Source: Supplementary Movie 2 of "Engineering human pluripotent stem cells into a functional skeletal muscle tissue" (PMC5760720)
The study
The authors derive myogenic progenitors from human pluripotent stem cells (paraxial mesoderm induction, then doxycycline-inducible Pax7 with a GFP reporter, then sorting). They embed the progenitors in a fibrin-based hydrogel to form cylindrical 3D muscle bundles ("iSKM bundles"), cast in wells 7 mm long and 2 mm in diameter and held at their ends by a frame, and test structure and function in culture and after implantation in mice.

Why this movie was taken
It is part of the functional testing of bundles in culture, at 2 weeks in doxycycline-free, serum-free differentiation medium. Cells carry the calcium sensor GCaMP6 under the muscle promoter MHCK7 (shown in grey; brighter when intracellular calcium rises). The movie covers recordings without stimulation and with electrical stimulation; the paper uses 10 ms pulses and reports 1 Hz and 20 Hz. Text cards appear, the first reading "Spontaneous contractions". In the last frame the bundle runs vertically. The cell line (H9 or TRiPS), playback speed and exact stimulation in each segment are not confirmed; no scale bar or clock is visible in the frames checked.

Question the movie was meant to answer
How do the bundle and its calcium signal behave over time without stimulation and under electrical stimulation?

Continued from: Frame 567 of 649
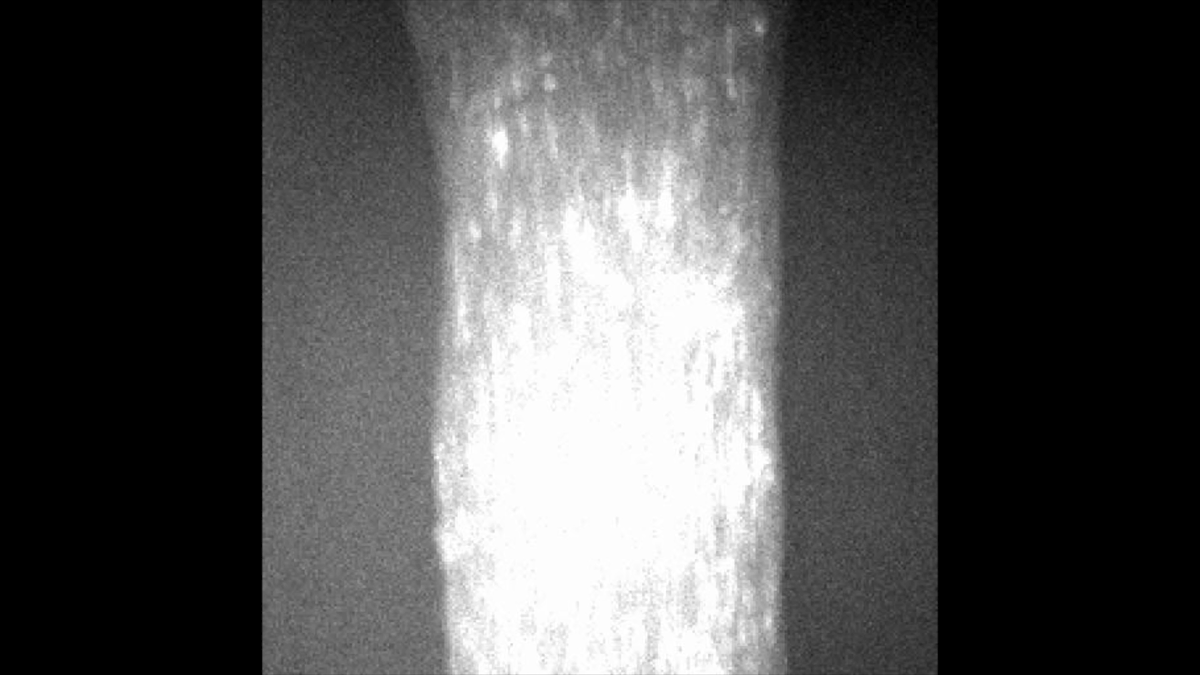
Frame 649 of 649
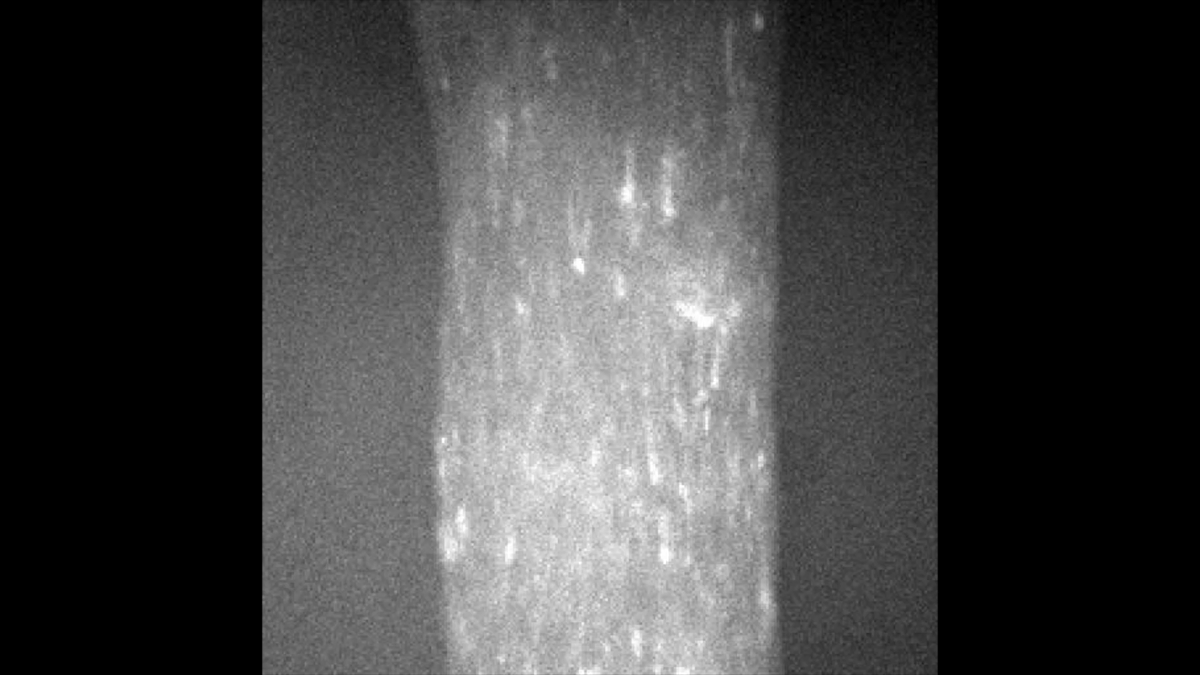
The myotubes sum their responses to the train into one sustained contraction. In the unsaturated upper stretch GCaMP6 keeps creeping up until about frame 600, to about twice the tallest 1 Hz rise, and holds there until about 620. The raised response lasts about 60 frames, far longer than a single transient, without sagging, so stores and excitability kept up, though the sensor's slowness and saturation lower down could hide ripple. Lower landmarks are drawn in until the muscle is about seven to nine percent shorter, against three to four at 1 Hz, and held there. This supports a fused, tetanus-like contraction, although force is not measured.

After about 620 the signal falls steeply across the bundle, probably because pulses stop and SERCA catches up. Recovery is incomplete when the clip ends: about a quarter of the calcium rise remains, against a tenth at the same delay after a 1 Hz transient, and lower tissue is still three to five percent short. Several narrow axial streaks that were not prominent before the train, including a pair above the persistent cluster and a few just below it, now outshine their neighbours. These are probably individual myotubes clearing calcium slowly or firing on.

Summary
The bundle is human myotubes held in an anchored gel, aligned along its axis. Membrane depolarisation probably opens ryanodine receptors through Cav1.1. Released calcium lets cross-bridges pull, and SERCA re-stores it. Times are frame numbers, as there is no clock.

Without stimulation, the tissue is still to about 80, then moves unevenly to about 157, straining itself by around a tenth and dragging its anchored end. From about 158 to 231 the clip runs backward through those same frames, so it contains one bout of movement, not two. Under the 1 Hz card (233 to 423), three bundle-wide GCaMP6 transients begin about 36 frames apart (near 300, 336 and 372). Shortening of three to four percent follows each rise and outlasts the calcium peak. Under the 20 Hz card (425 to 649), the same bundle stays quiet until about 560, then brightens together, exceeds any 1 Hz response by 567 and holds until about 620. It shortens by about seven to nine percent. At 649 about a quarter of the calcium rise and part of the shortening remain.

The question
The movie answers partly. Unstimulated tissue moves and deforms (80 to 157), probably through spontaneous contraction. That recording is transmitted light, so it cannot show the calcium, and because it is played forward and then in reverse it cannot give a twitch rate, a recovery time or even a certain direction of time. Under the 1 Hz card, calcium rises and falls as separate, collective transients, each followed by shortening and relaxation (300 to 423). Under the 20 Hz card, responses merge into one sustained calcium rise with held, larger shortening (560 to 620), supporting a fused, tetanus-like contraction. In human muscle bundles from primary cells, tetanic stimulation likewise raises both calcium and force above a twitch [PMC4337710]. Less certain are the true pulse timing, since no marker is shown, peak calcium and ripple in the saturated lower stretch, and force, which is not measured.

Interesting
Spontaneous activity may come in bouts. Tissue moved in the first recording, yet no collective calcium event appeared in the quiet before the 20 Hz response (485 to 559). That first clip may be of another bundle, and in bundles from primary cells spontaneous contraction lasts only days and is rare beyond two weeks [PMC4337710]. Confidence is low; long GCaMP6 recordings of one bundle, with and without sodium-channel block, would test it.

The muscle seems to shorten fairly evenly. Lower tissue travels further, but travel grows roughly in proportion to distance from a nearly fixed upper end, and the dimmer upper stretch brightens by at least as large a fraction of its resting level. An anchor or stiffer tissue nearer the upper end would explain this better than stronger muscle below. Confidence is moderate; whole-bundle strain maps would settle it.

After the 20 Hz response, some single axial streaks stay bright while neighbours fade (637 to 649). Slow SERCA re-uptake, calcium leak or continued firing are possible. Confidence in the persistence is high, in its cause low; a longer recording with a low-affinity calcium dye would help.

A cluster near one margin stays bright at rest in both electrical recordings. Its excess over its surroundings hardly changes as transients rise, so it probably does not respond strongly itself. It may express more sensor, be autofluorescent, or hold chronically high calcium. A ratiometric calcium dye plus a death marker could separate these.

